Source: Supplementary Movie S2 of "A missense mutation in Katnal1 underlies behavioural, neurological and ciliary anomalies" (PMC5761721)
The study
The authors study mice carrying Katnal1 1H, a single-point (leucine to valine) mutation in the microtubule severing enzyme KATNAL1, previously reported as a recessive loss-of-function allele. They compare homozygotes with wild-type littermates in behaviour, brain anatomy and cilia.

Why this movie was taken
It is part of the examination of motile cilia on the ependymal lining of the lateral ventricle. The sample is a live vibratome slice (250 µm) from the brain of a postnatal day 2 Katnal1 1H/1H (homozygous mutant) mouse. A companion movie, S1, shows the wild type. The image is a single greyscale panel; no fluorescent marker or colour is described, so contrast comes from the unlabelled tissue. The file has 142 frames of 400 by 148 pixels. Frame interval, playback speed and scale are not given, and there is no clock, scale bar or label in the frames, so absolute beat frequency cannot be read from the file alone.

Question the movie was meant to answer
How do the cilia on this ventricular lining move, in rate and in beat pattern, and do they all move alike?

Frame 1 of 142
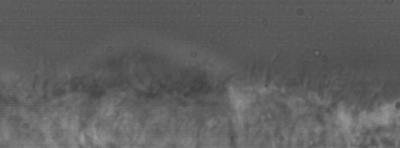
The wall of the lateral ventricle is seen edge-on, with textured brain tissue meeting the smooth, fluid-filled lumen. Its lining is ependyma, whose mature cells each carry a tuft of motile cilia. In such cilia, dynein arms slide the microtubule doublets of a 9+2 axoneme past one another, and linkages convert that sliding into bending. A fast effective stroke and a curled recovery stroke, aligned across cells, move cerebrospinal fluid along the wall. In mice, ependymal cells acquire their tufts mainly over the first postnatal weeks, so at day 2 the lining is probably a mix of ciliated and still-maturing cells.

This animal lacks normal KATNAL1, a microtubule-severing enzyme. Severing could influence how axonemes or the basal bodies' microtubule network are built, so the movie tests whether the mutant cilia beat at a normal rate, with a normal waveform and alike.

The mutant lining has made cilia: fine, hair-like processes project into the lumen on both sides of a broad dome, some nearly upright and others tilted. The dome may be a bulging cell or tissue lying out of focus. The differing tilts could be different beat phases or different resting orientations; one still frame cannot show whether any cilium is beating.

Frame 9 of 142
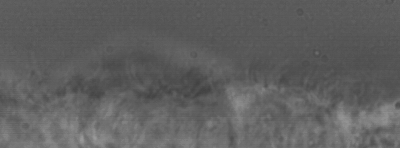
The mutant ependymal cilia are motile. Their poses change from frame to frame while the tissue beneath and the outline of the dome stay put, so the axonemes are bending actively rather than being carried by slice drift. This makes beat phase the likelier source of at least some of the tilts noted earlier. On the lining beyond the dome, cilia that stood nearly upright lean by the next frame. At frame 4 one group lies in long, low arcs over the surface while close neighbours stand upright, and by frame 5 shafts in that area are steep again. The cilia left of the dome also change shape. Cilia beat across the face of the dome too: faint, curved shafts arch toward its left flank at frame 1, darker ones lean the other way at 5 and 6, and the first pose is back at 9.

Loss of normal KATNAL1 function therefore has not abolished dynein-driven sliding or its conversion into bending here. Neighbours holding different poses could reflect a normal phase lag or poor coordination. Each large bend comes and goes within a frame or two, too coarse to separate effective from recovery strokes. The specks over the lumen stay fixed, probably dirt in the optics, so they do not report flow.

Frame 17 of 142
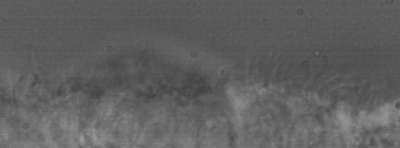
The mutant cilia keep cycling: some come back to a pose after leaving it, as expected if dynein activity alternates between opposite sides of the axoneme, bending it one way and then the other. The clearest case lies over the dome, where curved shafts arch toward its left flank at frame 16 as they did at 1 and 9. That is a return in seven or eight frames, but beats this coarsely sampled could be aliased, so it is not a reliable period. Left of the dome, curved, steep shafts stand out at 12 and 13, fade at 14 and 16, and are distinct again at 17 in a different arrangement, so they give no period at all. They probably fade because they sweep quickly or leave the focal plane.

Beyond the dome, neighbouring cilia still differ. At frame 17, long, steep shafts stand beside the dome while those farther along the wall bend into low arcs; similar arcs there at frames 12 and 14 show that this pose recurs. A phase lag along the wall or differently oriented beats could explain this; I cannot follow a steady travelling wave that would favour the first.

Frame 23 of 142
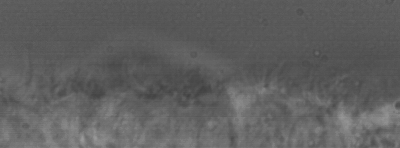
The mutant cilia go on beating. Left of the dome, a long shaft stands nearly upright at frame 19, shafts lean toward the dome at frame 21, the group is indistinct at 22, and a similar upright shaft is back at 23. This shows that the pose recurs, but not that the beat takes four frames: poses here are generally no more alike four frames apart than at other intervals, and several beats may pass unseen between sightings. The upright pose may be an extended part of the stroke, though its direction remains unresolved.

Beside the dome, cilia are steep at frame 17, tilted away at 19, hard to resolve around 21, and splayed at different angles at 23. That spread suggests the cilia there do not all share one phase or beat plane, although overlapping cilia at several depths could look the same. The tissue below holds still, so the motion comes from axonemes bending above anchored bases. Nothing here distinguishes a KATNAL1 effect from ordinary immaturity at day 2.

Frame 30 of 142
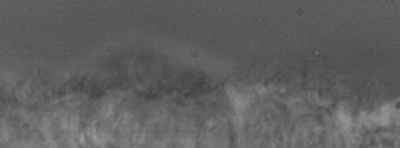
The mutant cilia keep beating, and their changing curvature shows that the axonemes bend along their length rather than simply pivoting at the base. Left of the dome, the upright shaft of frame 23 loses definition, and a steep, bowed shaft stands closer to the dome at 25. Little is distinct at 27, a steep shaft is back at 28, long shafts lie low along the dome's flank at 29, and an arched shape appears at 30. The low, curved poses could belong to a recovery stroke, but different cilia may be coming into view at each moment.

The sites do not keep time together. Steep poses left of the dome return at no fixed interval, whereas cilia at the far end of the wall beyond the dome tend to resemble themselves every second frame and those over the dome about every seventh. These are sampled rhythms, not beat periods, but different rhythms in the same frames mean the groups probably beat at different rates. A dark spot among the cilia beyond the dome at 30 could be cilia overlapping or pointing toward the viewer, or a drifting particle.

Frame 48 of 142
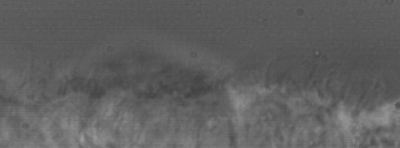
The mutant cilia keep beating, and beyond the dome their bends now show a preferred direction. At frame 39 one shaft stands upright near the dome while a neighbour hooks over, tip pointing away from the dome. At 42 long, nearly parallel shafts bow the same way, and at 48 many cilia along this stretch lean away from the dome together. This suggests a partly shared beat axis, probably set by similarly oriented basal bodies, so the splay I noted at frame 23 need not mean different beat planes. Phase still differs, because upright and strongly hooked cilia coexist at 39.

The hooked shape shows pronounced bending along the axoneme and could be a recovery stroke, but the stroke direction remains unresolved. Left of the dome, steep shafts at 36 become indistinct by 45. The dark spot of frame 30 is gone from its place at 33, which fits a passing overlap of cilia or a particle moving on. This interval does not refine the beat period.

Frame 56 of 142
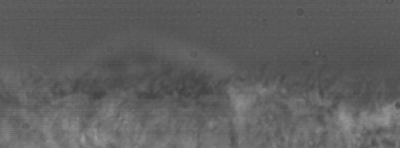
The mutant cilia keep beating, and cilia rooted close together are at different stages of the beat. Just beyond the dome, a shaft or small tuft keeps its base at one point on the lining: its upper part bows away from the dome at frame 48, leans farther at 49, is steep again at 51 and 52, and is nearly upright at 55. A fixed base with a changing distal curve fits an axoneme bending above an anchored basal body. Farther along, cilia hook over at 49 and lie in long, low arcs at 51 while that shaft stands tall, then are steeper at 52. Left of the dome, a long, almost straight shaft leans away from the dome at 50 and is gone by 51, so the stroke there reaches that side too.

This contrast beyond the dome favours a phase difference, though the nearer shaft may also sweep a narrower angle or beat partly out of plane. A dark mark at 56 runs along a leaning shaft, so the similar spot at 30 was more likely overlapping or foreshortened cilia than a particle. Large bends still reverse within about one frame, leaving rate and stroke direction unresolved.

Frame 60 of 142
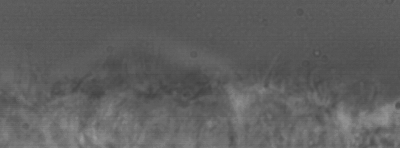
The mutant cilia keep beating, but their changes from one frame to the next cannot be read as the course of one beat. Farther along the wall beyond the dome, shafts are nearly upright at frame 56, in long, low arcs pointing away from the dome at 57, still bowed at 58 and 59, and steep again at 60. This looks like a quick drop and a slow rise, yet a companion movie of the same field (S4), sampled finely enough to follow single beats, suggests that each frame here comes roughly 0.5–0.9 of a beat after the last, if rates were alike in both. The five frames then span several beats, and the apparent order may even run backwards.

The sampled rhythms still differ between sites: poses beside the dome tend to recur about every 3.7 frames, those at the far end about every 2.1, and those over the dome about every 7.3. The mutant cilia therefore do not all beat at one rate. Beside the dome, several shafts are steep at 58, and a long, almost straight one leans away at 60 while the farther group is bowed, so neighbours also hold different stages at once.

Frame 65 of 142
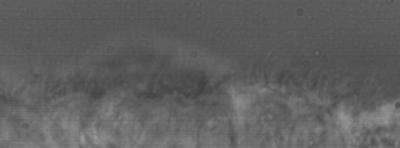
The mutant cilia keep beating, and the quick drop and slow rise seen at frames 56 to 60 does not recur. Farther along the wall beyond the dome, shafts are leaning at 62 and lie in low arcs away from the dome at 63, yet most stand steep by 64 and remain so at 65. Here the large rise fits within one frame. Two opposite orders are expected if most of a beat passes between frames, so neither assigns the effective or the recovery stroke.

Beside the dome, the long, straight shaft of frame 60 gives way to leaning cilia by 63, and at 65 a row of similarly curved, steep shafts extends along the wall. Neighbours can therefore hold similar poses together, consistent with a partly shared beat axis and with phase differences that are sometimes small. Left of the dome, an arched shape at 61 fades and steep shafts appear at 64, so cilia there remain motile too.

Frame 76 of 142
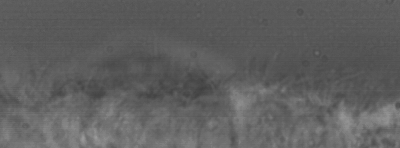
The mutant cilia keep beating, and their low pose now appears in two forms. Farther along the wall beyond the dome, shafts that were steep at frame 65 curve into strong, low arcs away from the dome at 69, while cilia beside the dome stay steep. At 76 long, faint shafts again lie low in that direction but look straighter. A nearly straight low cilium could be ending an effective stroke and a curved one recovering, though cilia at different depths or beating partly out of plane could also differ this way, so stroke direction stays open.

Neighbours still differ in phase: at 74 long, steep shafts stand at the far end of this stretch while closer ones bow over. A dark spot among the cilia at 71 gives way to a dark mark along leaning shafts at 72, again favouring overlapping or foreshortened cilia over a particle. Left of the dome, an upright shaft at 72 is gone by 74. The beat period is not refined.

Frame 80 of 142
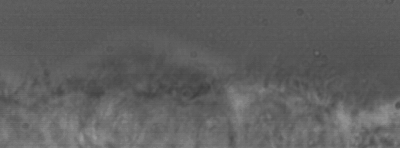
The mutant cilia keep beating, and those left of the dome now show several poses in quick succession. At frame 77 a shaft there is bowed with its base on the lining, at 78 several lean toward the dome, and by 79 fainter, steeper shafts reach into the lumen. At 80 they break into short dark marks with a compact spot above the lining. Fainter marks lie near that spot at 78 and 79, so it is probably cilia overlapping or bending toward the viewer, though a particle remains possible. Some beating out of the focal plane would also help explain why this group fades so often.

Beside the dome, a long, upright shaft at 77 is replaced at 78 by a fan of mostly steep shafts while cilia farther along curve away. Another leaning shaft is distinct at 79, and shorter, curled shapes predominate farther along at 80, where one faint, long shaft still stands near the dome. Neighbours thus hold different poses at 78 and 80 alike. Stroke direction and beat rate remain unresolved.

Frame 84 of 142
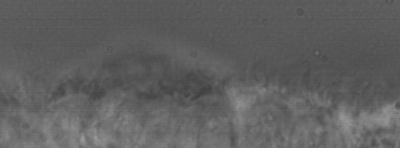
The mutant cilia keep beating, and those at the far end of the wall beyond the dome are motile too. They are hard to resolve at frame 80, then stand out as steep shafts at 81. Shafts lean away from the dome at 82 and 83, and by 84 only faint pieces remain. Their lean matches that of cilia nearer the dome, so the partly shared beat axis probably extends along this stretch. The lean seems to develop over two or three frames, but poses here tend to recur about every 2.1 frames, close to alternation from frame to frame, so this slow course is more likely a sampling effect or different cilia coming into focus than one gradual stroke.

Beside the dome, long shafts lean away at 82, while at 83 several are nearly upright as the farther cilia still slant, again showing different stages along the wall. With different sampled rhythms at the two sites, that difference should keep shifting rather than hold as a fixed lag. Left of the dome, the compact spot of frame 80 is gone by 84, which fits a passing overlap of cilia but does not exclude a particle. Rate and stroke direction remain unresolved.

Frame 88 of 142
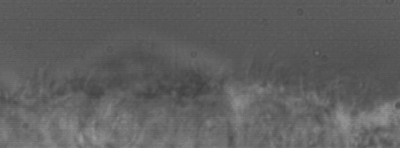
The mutant cilia keep beating, and one stands out over the dome itself: at frame 87 a long, dark shaft leans obliquely across the dome's face, away from its left flank, and is gone at 88. A dark oblique streak low on the dome at 84 is gone at 85, and fine shapes there keep changing through 88 while the dome's outline holds. Cilia therefore beat in front of or behind the dome, as their recurring poses at the start of the movie also showed, on a curved or deeper part of the lining; the dome does not move. Poses over the dome tend to recur about every 7.3 frames, unlike the sites on either side.

Just beyond the dome, shafts stand nearly upright at 85, lean away at 86, are shorter and less distinct at 87, and are long and steep again at 88. The lean away recurs along the same axis. At the far end, shafts are steep at 85 and again at 87 but faint at 88, when cilia beside the dome are distinct. That shows different stages along the wall, although focus could contribute. Rate and stroke direction remain unresolved.

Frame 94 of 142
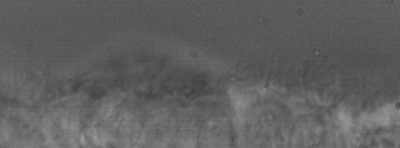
The mutant cilia keep beating, and at frame 92 cilia along one stretch hold two stages of the beat at once. Just beyond the dome, several shafts stand nearly upright, while at the far end long, almost straight, parallel shafts lean away from the dome. The far shafts are faint at 91, shorter at 93 and lost by 94. Their parallel lean supports a locally shared beat axis, and the contrast with the upright group shows different stages along the wall at that moment.

Beside the dome, the steep cilia of 88 are followed by an upright shaft at 89, shorter and mixed poses at 90 and 91, a row standing at 92, lower shapes at 93 and steep shafts once more at 94. These uneven returns fit a sampled rhythm of about 3.7 frames with several cilia overlapping, so no single return should be treated as a beat period. At 94 a dark, hooked shaft farther along shows strong distal bending beside straighter neighbours. Left of the dome, an upright shaft at 91 gives way to leaning ones at 92.

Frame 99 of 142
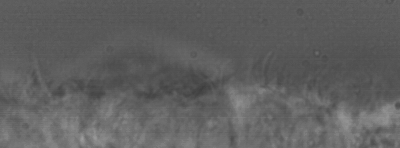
The mutant cilia keep beating, and those left of the dome again show that their stroke crosses the upright position. A long shaft there stands nearly upright at frame 96, several steep, roughly parallel shafts follow at 98, and at 99 a long, almost straight one leans away from the dome, much as at 50, whereas at 78 cilia here leaned toward it. Bending to both sides fits dynein activity alternating across the axoneme, although these may be different cilia. An extended shaft with so little curvature could be near either end of an effective stroke, so direction stays open.

The straight shaft at 99 is also long: it spans about a third more than the longest one beside the dome in the same frame. A companion movie of this same field (S4) is described as showing extremely long cilia, so this may be one, though tilt and focus alter apparent length. Beyond the dome, one shaft stands upright at 96 while those farther along arc away. Many curve the same way together at 98, and by 99 long, parallel, gently bowed shafts stand beside the dome while farther cilia look short. This supports a locally shared beat axis. Rate remains unresolved.

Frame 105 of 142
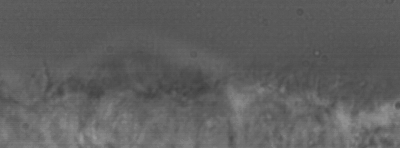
The mutant cilia keep beating, and left of the dome a shaft rooted close to the base of the straight one at frame 99 now stands nearly upright with a bend along its length. If it is the same cilium, its axoneme has gone from an extended lean away from the dome to a curved, raised pose above an anchored base. The straight shaft is lost within one frame, and only faint, changing shapes fill the gap until 105, so several beats could have passed unseen and this six-frame return adds no period. A compact spot above this lining at 103 recalls the one at 80; foreshortened or overlapping cilia remain the likelier source.

Beyond the dome, the long, bowed shafts of 99 are gone by 100, while one farther along stands steep. At 103 cilia beside the dome are steep as farther ones arc low, again suggesting a phase difference. By 105 mostly short shapes remain there. Stroke direction stays unresolved.

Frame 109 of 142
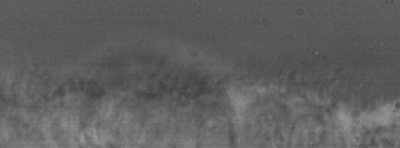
The mutant cilia keep beating, and a stretch of lining that showed mostly short shapes at frame 105 raises long shafts by 106. The short shapes were therefore probably cilia bent out of plane or caught in motion, not stunted ones. At 106 cilia beside the dome stand steep and long, while one farther along rises from the lining and bows its upper part away from the dome, so its axoneme bends along its length above an anchored base. By 107 that bowed shaft has broken into short dark pieces, and at 108 only a short, steep segment is clear near the same site, again a change within one frame.

Leaning shafts are clearer at the far end at 108, then faint at 109, which fits a phase difference, though focus could contribute. A compact dark mark above the lining at 109 is probably another foreshortened or overlapping cilium. Left of the dome, the bent shaft of 105 is lost by 106, with only faint, steep shapes at 109. Rate and stroke direction remain unresolved.

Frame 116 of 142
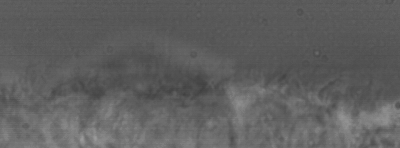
The mutant cilia keep beating, and the bend in the axoneme now appears close to the base as well as near the tip. Farther along the wall beyond the dome, short, steep shafts at frame 115 give way at 116 to a dark shaft that curves sharply just above the lining, then runs out fairly straight, away from the dome. At 94 a shaft was hooked distally instead. In other motile cilia, bends start near the base and travel toward the tip, so these could be stages of one propagating bend, though I cannot follow it within a single cilium.

Phase still differs between neighbours: at 110 a shaft stands upright beside the dome while farther ones arc low. At 113 steep shafts stand both there and at the far end, but by 114 the far ones are faint. Left of the dome, steep shafts at 111 and 113 are indistinct by 116. The dark mark at 116 lies along a leaning shaft, supporting overlap rather than a particle. Rate and stroke direction remain unresolved.

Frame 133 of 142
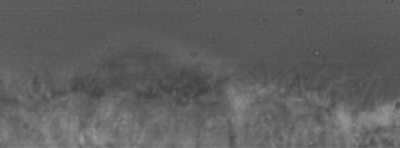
The mutant cilia keep beating, and those left of the dome now also show a shared tilt. A long shaft stands nearly upright there at frame 125, a shorter, gently curved one is distinct at 127, several almost straight, parallel shafts lean toward the dome at 130, and an upright, bowed one is back at 133. The parallel lean suggests that similarly oriented basal bodies give this group a local beat axis too. It also strengthens the reading that the stroke here reaches both sides of upright, since a shaft leaned away at 99.

Beyond the dome, a long, straight shaft leans away at 125 while one farther along is sharply bent partway up, its long distal part lying nearly flat and pointing away, so strong bends also occur mid-shaft. At 133 shafts beside the dome are splayed around upright, two cross farther along, and far ones lean in parallel. The far lean recalls frame 92, but the cilia beside the dome are posed differently. A fixed phase lag between these groups is unlikely anyway, because their poses recur at different intervals, about 3.7 and 2.1 frames. The sampling leaves stroke direction and absolute rate unresolved.

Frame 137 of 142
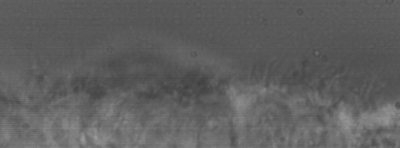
The mutant cilia keep beating, and compact dark spots appear among them on both sides of the dome in the same frame. At 137 one lies above the lining left of the dome and another among the cilia beyond it; neither is evident at its site at 136. Such spots keep appearing briefly where cilia beat, so they are more likely crossing cilia or shafts curving toward the viewer than stray particles, and part of the beat is probably out of plane. In the finer companion movie of this field (S4), such a spot tops one shaft for a few frames and vanishes as the shaft straightens, as expected of an end-on bend; a swollen tip, reported in other slices of this mutant (S3), is another possibility.

Beside the dome, long, faint shafts stand steeply at 134 while cilia farther along curl into low arcs away from it. Few are distinct at 136, when far-end shafts are steep, and by 137 a row of nearly parallel, steep shafts stands beside the dome. This again supports a shared local beat axis with different stages along the wall. Left of the dome, the bowed shaft of 133 is lost by 134. Stroke direction and absolute rate remain unresolved.

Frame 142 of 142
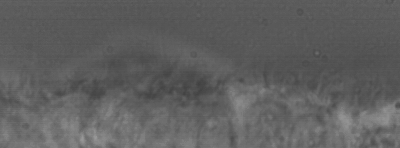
The mutant cilia are still beating when the movie ends, and the stretch beyond the dome passes through one more steep, leaning and steep sequence. The row beside the dome is steep at frame 137, long shafts there lean away at 140, and steep ones stand again at 141 while farther cilia arc low. This four-frame return fits the sampled rhythm of about 3.7 frames kept here all along, but more than one beat probably passes in that time. At 140 a row of short, similarly curved shafts lies farther along beside the long leaning ones, again fitting a shared local axis with differing phase. Left of the dome, several steep shafts appear at 139 and are indistinct by 140.

Overall, these KATNAL1-mutant ependymal cells have built cilia that bend actively throughout, with local alignment. They do not all beat at one rate: the sampled rhythm differs between the far end, the stretch beside the dome and the dome itself from early to late. Wild-type cilia in movie S1 also keep different sampled rhythms at different sites, so this alone does not mark the mutation. Whether the rate or waveform is abnormal needs the frame rate and finer sampling in both genotypes.

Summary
Ependymal cells line the ventricle and bear motile cilia. In such cilia, dynein slides axonemal doublets and linkages turn the sliding into bending, which in mature ependyma moves cerebrospinal fluid. This KATNAL1-mutant lining already has cilia at frame 1, and they are motile by frame 9, on both sides of the dome and over its face. They keep beating to frame 142 while the underlying tissue holds still, so the axonemes bend above anchored bases. Beyond the dome, shafts alternate between steep poses and arcs away from it, with many leaning together at 48. Bends appear near a tip at 94, close to a base at 116 and mid-shaft at 125. Left of the dome, cilia lean toward it at 78 and 130 and away at 50 and 99. A long shaft crosses the dome at 87. Beating neither stops nor becomes uniform, and each site keeps its own sampled rhythm with no lasting change.

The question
Absolute rate is not answered. A companion movie of the same field (S4), sampled more finely, suggests that 0.5–0.9 of a beat passes per frame here, if rates were alike in both; returns of several frames are then aliased, and frame order cannot show stroke direction (56–60 and 62–65 conflict). Relative rate is answered: poses recur about every 2.1 frames at the far end, 3.7 beside the dome and 7.3 over it, so the cilia do not all beat at one rate. In S4 one beat takes about 16 to 26 frames depending on site. Pattern is partly answered: cilia bend along their length (56, 94, 116), and left of the dome probably to both sides of upright (78, 99). Neighbours often share a lean (48, 130) yet hold different poses at once (39, 92). Wild-type sites (S1) also differ in sampled rhythm, so non-uniformity alone does not show a mutant effect. A review reports that this mutation alters ciliary shape and beat frequency (PMC8369831); this movie cannot test that.

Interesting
Beyond the dome, low poses repeatedly point away from it (48, 63, 69). Basal bodies there may already share an orientation at day 2. I am moderately sure of the shared lean, less of its cause. Basal-foot staining and bead tracking of flow, in both genotypes, would test it.

Sites a short distance apart beat at different rates, so a single metachronal wave with fixed phase lag is unlikely to span them. I am fairly sure of the difference, unsure whether it reflects immaturity, the mutation or ordinary variation. High-speed frequency and phase maps in both genotypes would separate these.

A long shaft left of the dome (50, 99) spans about a third more than the longest beside the dome at 99, and S4 was described as showing extremely long cilia. It may be one; confidence is low to moderate. Compact spots (80, 103, 137) are probably end-on bends or crossings, since similar ones occur in wild type, but swollen tips remain possible. Labelled cilia imaged at several depths would decide both.

